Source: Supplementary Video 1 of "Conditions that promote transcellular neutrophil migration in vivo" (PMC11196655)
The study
The authors use 3D intravital confocal microscopy in living, anaesthetised mice to follow neutrophils leaving blood vessels in the omentum and the cremaster muscle. They compare normal mice with mice whose VE-cadherin is replaced by a VE-cadherin-α-catenin fusion.

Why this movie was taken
It gives an overview of omental vessels after intraperitoneal injection of 50 ng IL-1β. Red is PECAM-1 (all vessels, endothelial junctions); magenta is MECA-79 (high endothelial venules, HEVs, in milky spots); green is LysM-EGFP (neutrophils). It is a single panel; the opening frame shows only red, while the last shows all three colours. The legend says 3 h after stimulation; the methods say HEV recordings began at 2 h, with 23 s per Z-stack. The recipient genotype is not stated for this movie. Scale bar 50 µm. A clock is printed at lower right but reads 0:00:00 in both the first and last frames, so the duration is unsure.

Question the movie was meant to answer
Where and when do neutrophils leave the different vessels of the inflamed omentum?

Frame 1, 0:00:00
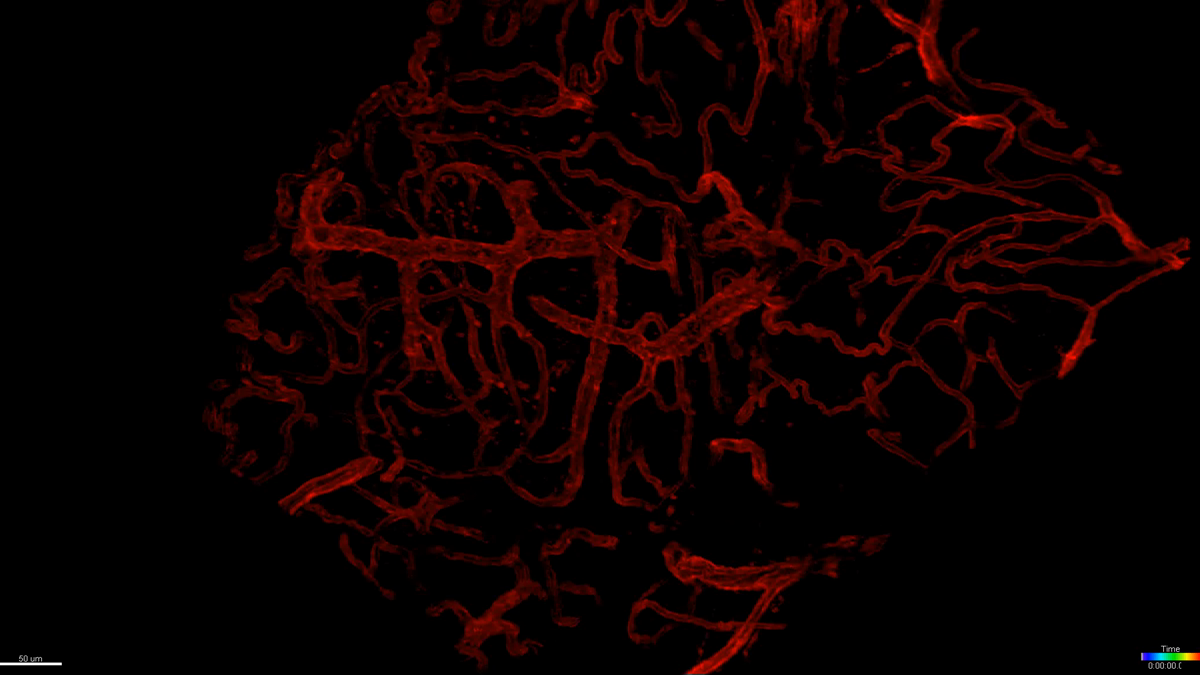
The omentum is a fatty peritoneal membrane dotted with milky spots, immune clusters that sample the abdominal fluid. Its blood vessels are tubes of endothelial cells, labelled here for PECAM-1, an adhesion molecule concentrated where those cells meet. Thin capillaries drain into wider venules, and in milky spots some venules are specialised as HEVs, whose MECA-79-reactive sugars bind L-selectin on passing leukocytes. In other inflamed tissues, IL-1β makes endothelium display selectins, integrin ligands and chemokines, so neutrophils roll, arrest, crawl and cross the wall, either between endothelial cells or through one. Locking VE-cadherin to α-catenin stiffens the junctional route; the wider study asks when cells then go through the endothelial body, while this overview asks which vessels they leave.

IL-1β was given hours ago, yet the vascular tree looks continuous and largely intact: a trunk roughly 20 µm wide, with a mottled PECAM-1 wall, branches into a dense tangle of capillaries whose two walls appear as paired lines. Its calibre and branching suit a venule, possibly an HEV, but MECA-79 is not yet shown. Small PECAM-1-positive bodies lie between vessels near the trunk, probably leukocytes, which also carry PECAM-1. With LysM-EGFP not displayed, neutrophil recruitment cannot yet be judged.

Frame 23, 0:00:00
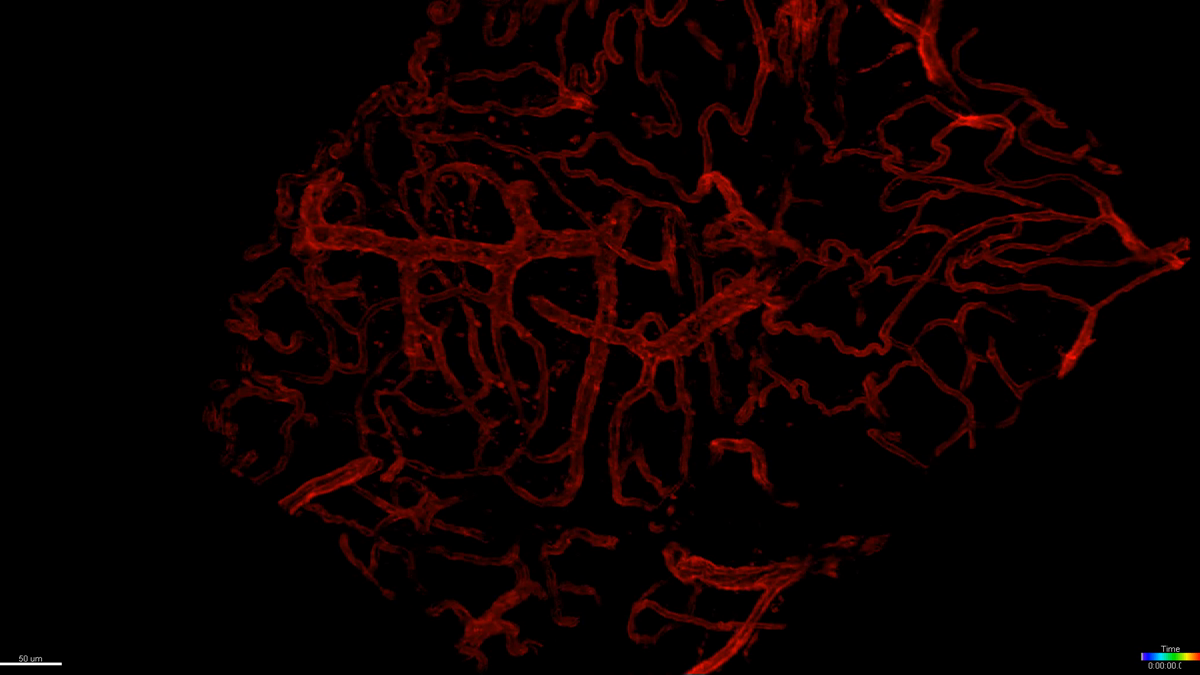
The omental vessels do not visibly change over this stretch: the trunk, its branches and the surrounding capillaries keep the same calibre and PECAM-1 pattern, and even the small PECAM-1-positive bodies between them stay in place. Because the clock remains at 0:00:00, this is probably one time point held on display, so it cannot show that those presumed leukocytes are stationary or that the endothelial junctions are stable.

The anatomy does suggest where to look next. The small bodies cluster among the branches around the trunk and are sparse among the long, thin vessels farther away, which would fit a leukocyte-rich milky spot beside ordinary, fattier omentum. MECA-79 would be needed to identify an HEV there, and LysM-EGFP to tell whether any of these cells are neutrophils.

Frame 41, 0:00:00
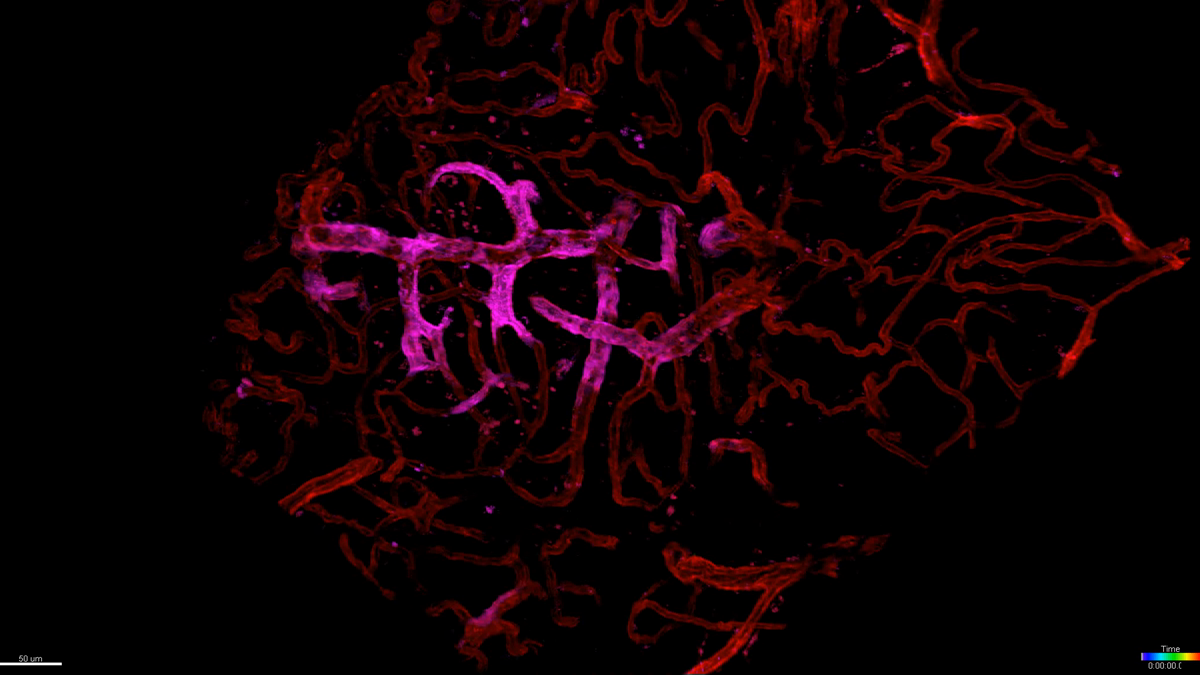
The trunk is now identifiable as part of an HEV network. MECA-79 marks much of its wall and several side branches, while most of the surrounding capillaries and the long vessels farther out carry PECAM-1 alone. The label has been switched on in the display with the clock still at 0:00:00 and the vessels unchanged, so the endothelium did not acquire these sugars during the movie.

Several branches lose MECA-79 along their length even though PECAM-1 continues, which suggests that HEV identity belongs to endothelial segments rather than whole vessels. The trunk itself has weakly labelled stretches, either from cell-to-cell differences in making the sulphated sugars or from uneven antibody access. Neutrophils carrying L-selectin could tether preferentially in the labelled segments, but none are displayed yet.

Many of the small bodies between vessels also carry signal in this channel; they may be leukocytes, perhaps macrophages, that bound or took up antibody, so this does not make them endothelial.

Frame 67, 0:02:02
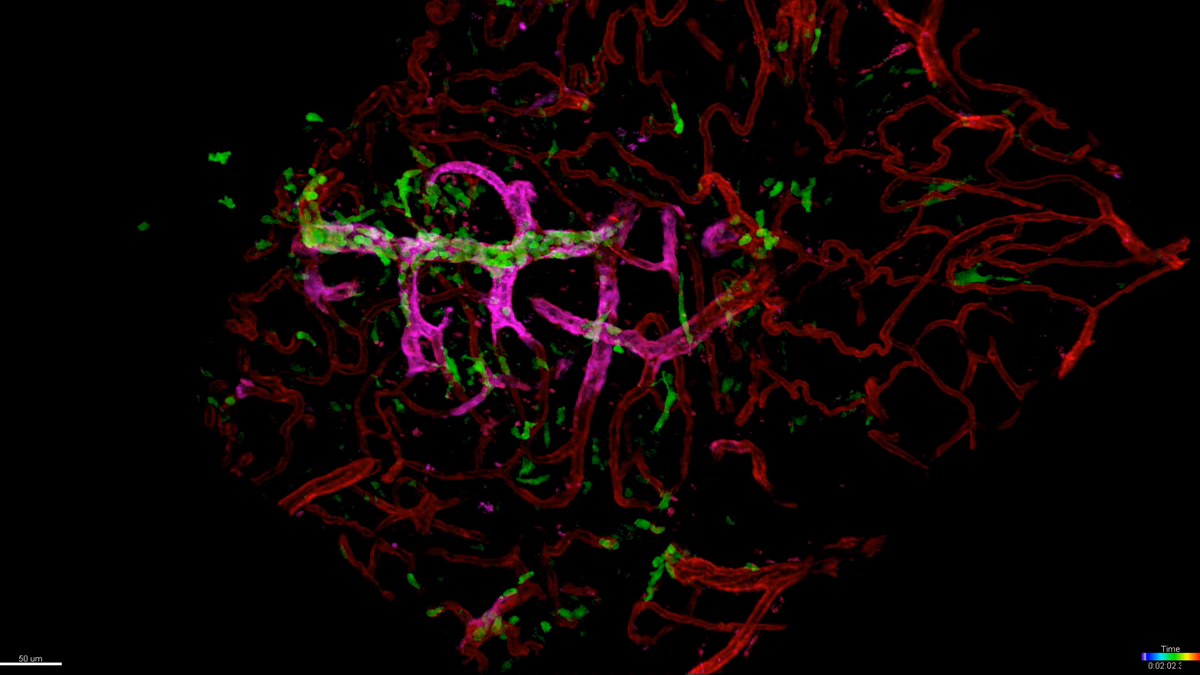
Neutrophils have already been captured in large numbers by the HEV trunk and many lie outside it, so recruitment was under way before this recording began. Turning on LysM-EGFP revealed these cells; they did not arrive at that moment. They pack the trunk, while the strongly MECA-79-positive arching branch and several side branches hold few. The crowd also continues into a MECA-79-poor end of the trunk, so MECA-79 alone does not predict arrest. Flow, chemokines or integrin ligands probably also matter.

By 0:02:02 neutrophils have rearranged along the trunk. Near the arch's tip they fill more of a thin, looping PECAM-1-positive capillary that joins the trunk: cells cover about half of it, but only about a tenth of the tissue around it. Their bent, elongated outlines therefore follow the vessel, probably inside it. Other cells between trunk and arch lie off any labelled vessel and have probably left the blood.

The image is held for about two minutes and then replaced in one step, so no individual crossing or its route can be resolved. Many of the small bodies between vessels remain EGFP-negative, so they are probably not neutrophils. Some dimmer, spread EGFP cells may be monocytes or macrophages, which can also express LysM.

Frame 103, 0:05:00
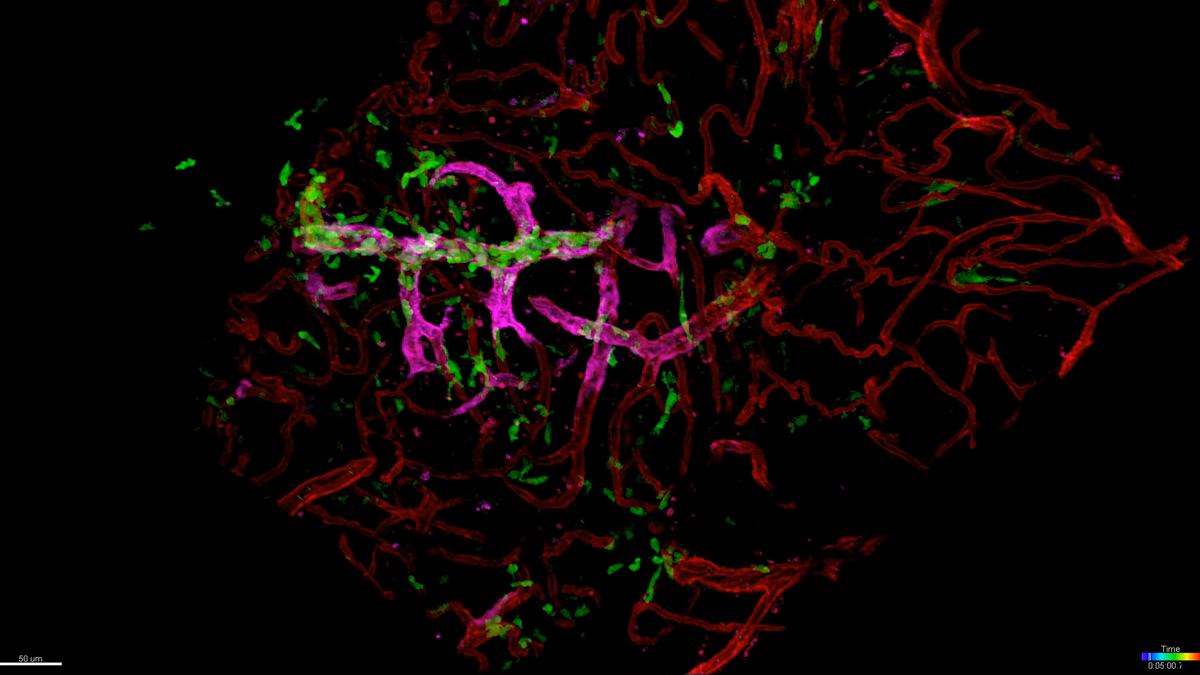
Neutrophils outside the HEV are now clearly migrating, while the trunk stays packed. Several cells beyond its crowded end lie farther from it, by roughly 15–25 µm if I have matched them correctly. That is a plausible distance for amoeboid crawling over about two minutes, though others nearby barely moved.

The earlier crowd between trunk and arch has thinned. At the arch's tip, bright neutrophils now bend around the upper part of the looping PECAM-1-positive capillary, while its stretch nearest the trunk has partly cleared. Movement along that capillary, probably within its lumen, explains the gathering better than a chemoattractant in the tissue there.

Neutrophils within the trunk have changed arrangement without emptying it, which fits crawling and exchange along the wall. A bright cell newly visible just below the trunk could have exited there or come from nearby tissue. The whole population again shifts in one step, so neither a crossing nor its route can be followed.

The large, dim EGFP cells among the distant capillaries hold their place and shape, supporting a macrophage-like identity. The vessels keep their layout, so neutrophil traffic continues without gross vascular disruption.

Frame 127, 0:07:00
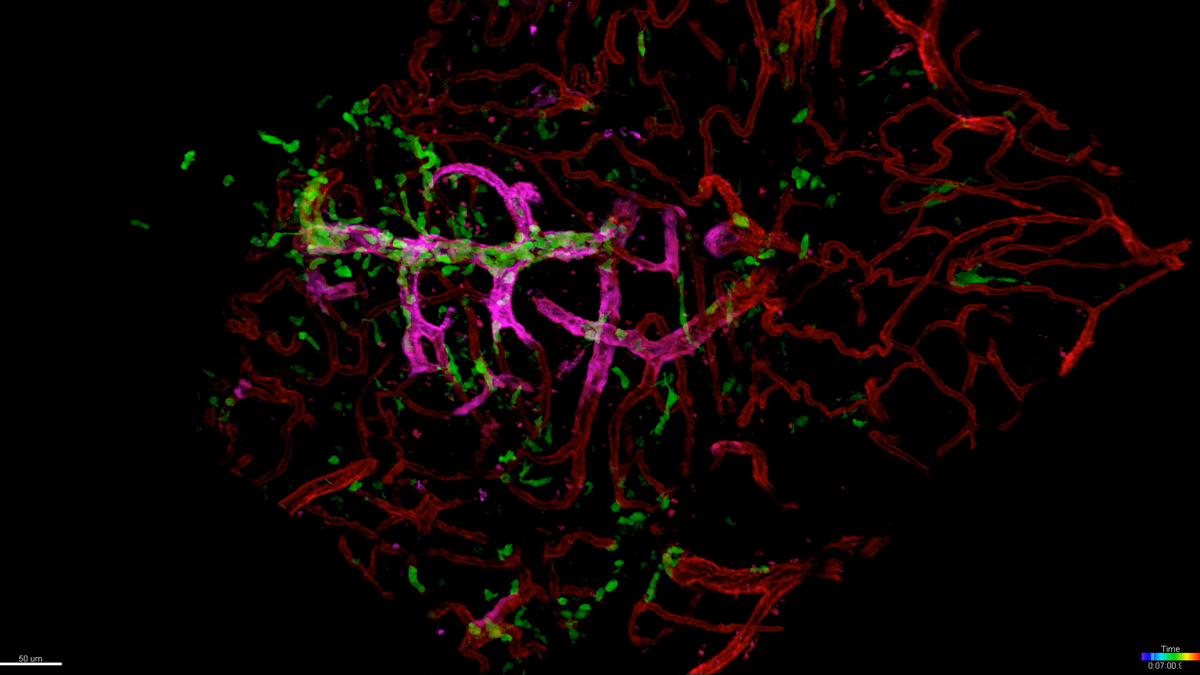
Neutrophils are spreading farther into the tissue around the HEV, and more lie beyond the trunk's crowded end. At the arch's tip they now follow the looping PECAM-1-positive capillary both above the loop and down its two arms toward the trunk. The chain therefore probably marks the path of a small vessel, not cells streaming through tissue. Outside vessels, IL-1β-stimulated stromal or mesothelial cells probably supply chemokine, but no single direction dominates.

MECA-79-positive wall shows more clearly between neutrophils in the stretch next to the crowded end, while several bright cells just below the trunk lie outside it. Local exit could explain this, as could crawling along the wall or detachment into blood. A few neutrophils also surround the PECAM-1-positive, largely MECA-79-poor venule beyond the HEV network, so traffic is not confined to HEVs. The cells again change in one step, leaving routes unresolved.

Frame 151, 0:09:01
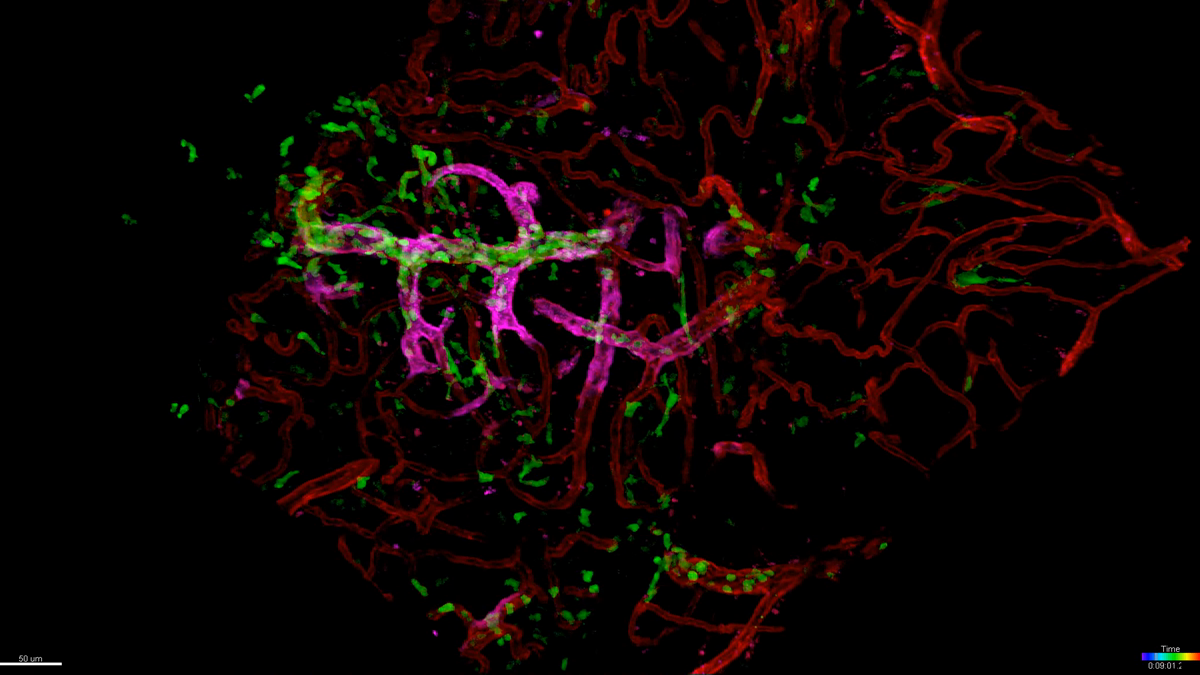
Neutrophils are now accumulating inside an ordinary venule, strengthening the case that capture does not need HEV sugars. The wide, PECAM-1-positive but MECA-79-negative vessel well away from the trunk held only a few cells at one end. It now carries a string of rounded neutrophils, which raise the covered part of its wall from about 6% to 20% between two images. Roundness fits recent arrest, probably on IL-1β-induced selectins and integrin ligands; crawling cells would usually be flattened or elongated, and cells rolling fast would probably be blurred. In the TNF-inflamed omentum, MECA-79-negative venules also gather neutrophils, mostly rolling (PMC4785224). The oblique vessel joining the HEV network fills little over the same interval, so a general surge of circulating neutrophils is less likely than a local change in flow or endothelium. None can be called extravasated yet.

Around the HEV, neutrophils just outside the trunk's crowded end have roughly doubled in area, as local exit would predict, although some could have come from nearby tissue. In the looping capillary at the arch's tip the file has broken into separate, bent cells. The trunk stays packed, so cells lost from it are probably being replaced, although neither entry nor exit is resolved.

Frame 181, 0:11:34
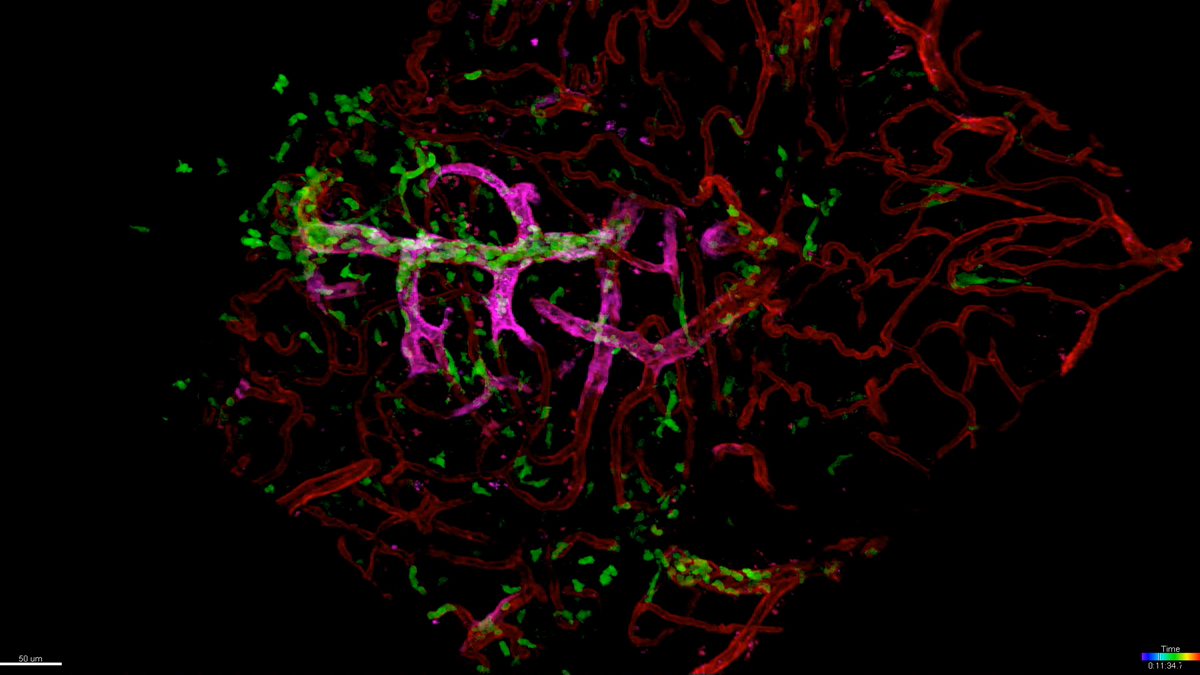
Neutrophils in the ordinary venule now appear to be moving from capture to adhesion. The separate, round cells seen at 0:09:01 have given way to a denser layer of flatter, closely packed cells along its PECAM-1-positive wall. This fits integrin-mediated arrest and spreading, the usual prelude to crawling and exit, although replacement by newly arrived cells would look similar. Their persistence argues against a brief pulse through this vessel. The oblique vessel and the venule beyond the HEV network change much less, so capture is increasing in particular vessels and not equally everywhere.

Around the HEV, neutrophils remain mobile and the trunk stays packed. Several cells lie just outside its crowded end. At the arch's tip a nearly continuous, slender file now runs from the capillary's loop back to the trunk along its PECAM-1-positive wall. Neutrophils squeezed in single file through the lumen would make this outline. The population again changes in one step, so direction of travel and exit routes remain unresolved.

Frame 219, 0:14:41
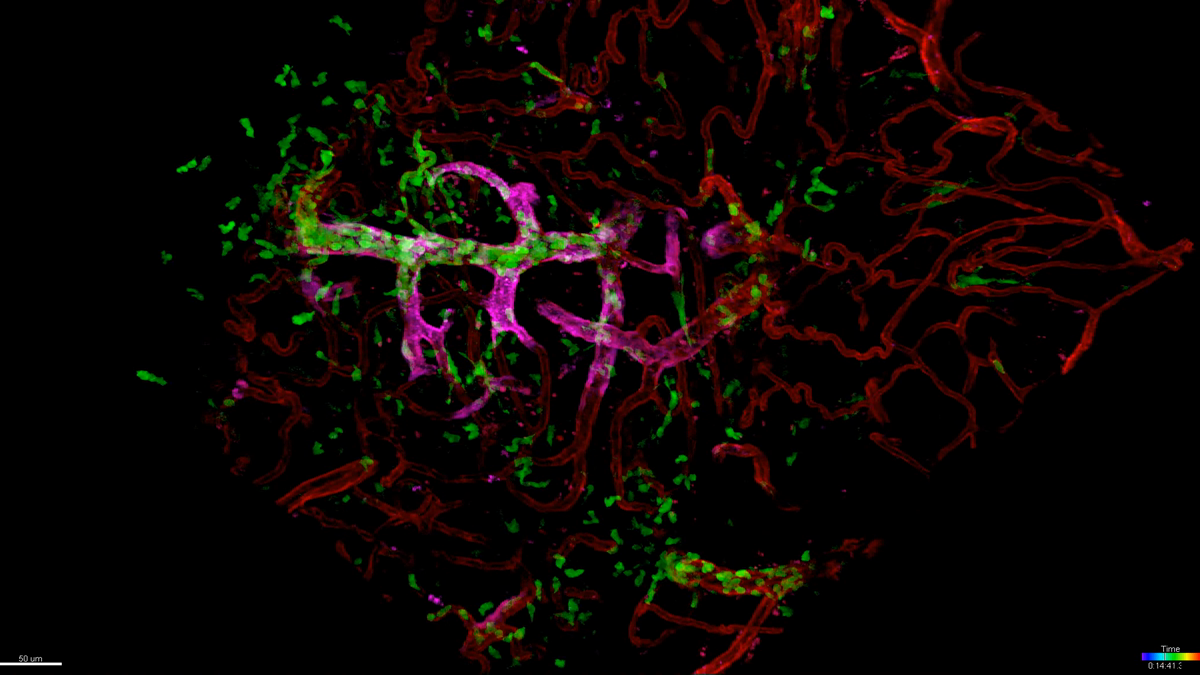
Neutrophils probably now occupy the tissue beside the ordinary venule as well as the vessel itself. They line more of its MECA-79-negative wall, and many more cells lie beyond the end nearest the HEV network. This fits local exit after adhesion, although cells arriving through the tissue would look the same. Many along the wall look rounded again, so capture probably continues alongside spreading.

The strongly MECA-79-positive arching branch is no longer nearly empty: neutrophils reach into it from its junction with the trunk and dot its curve, covering about a third of it, up from roughly 15%. Crawling out of the packed trunk or new capture there would both explain this, so its earlier emptiness was not a fixed inability to hold neutrophils. At the HEV trunk's MECA-79-poor end, more PECAM-1-positive wall is exposed while more neutrophils lie farther out, consistent with outward crawling; the rest stays packed.

At the arch's tip, the file in the looping capillary first reached only part of the way down its arm, then bunched around the loop and both arms. Neutrophils therefore rearrange within this small vessel. Changes come in two steps, leaving routes unresolved.

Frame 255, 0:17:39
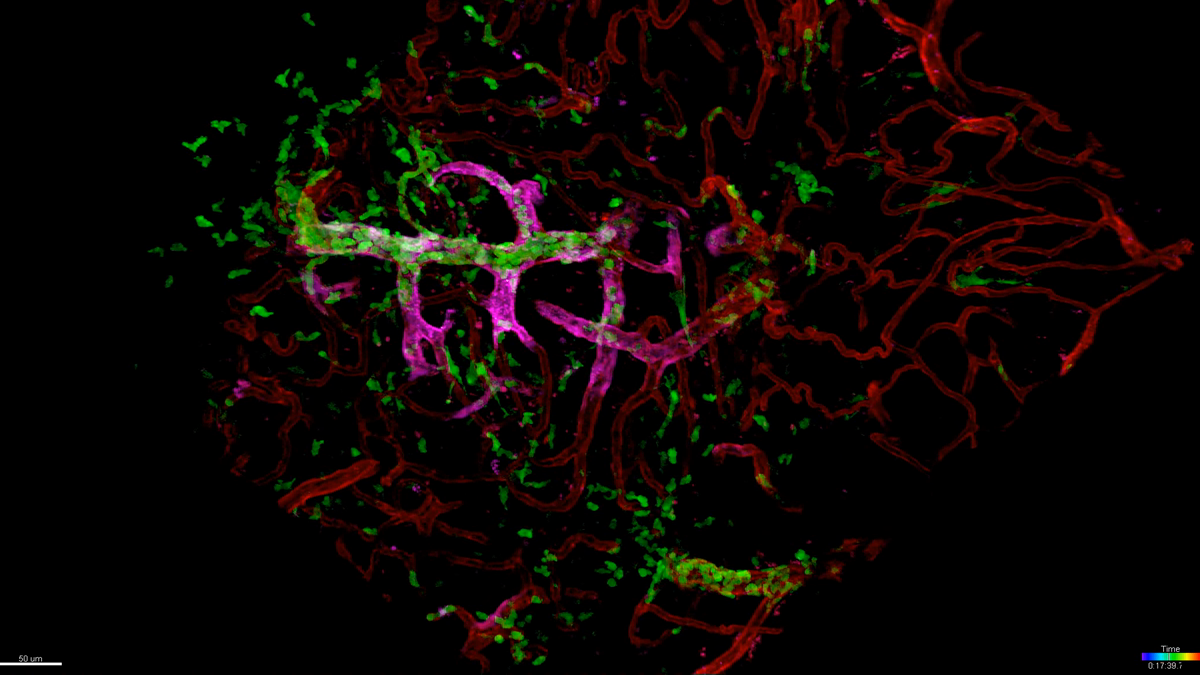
Neutrophils outside the HEV trunk's crowded end are now drawing into a curved stream instead of simply scattering. A denser band sweeps away from that end toward the neighbouring capillaries, while PECAM-1-positive wall stays exposed inside it. This fits recently exited cells following a shared chemokine or matrix path, though they could also be gathering from nearby tissue. The trunk remains packed, and the arching branch keeps a file of neutrophils along the limb nearest the trunk.

At the arch's tip, neutrophils again fill the looping capillary and its long arm down to the trunk. Their return to the same PECAM-1-positive contour favours confinement by that vessel, probably in its lumen, though a projected image cannot exclude crawling on its outer surface.

Neutrophils just beyond the partly MECA-79-negative venule have gathered from a loose arc into a tight cluster, possibly an early swarm, but one small cluster could be chance. Fewer bright cells remain in that venule. The ordinary venule keeps filling, with neutrophils now over about half of its wall, so adhesion there still outpaces loss. The whole rearrangement appears in one step, so exit routes remain unresolved.

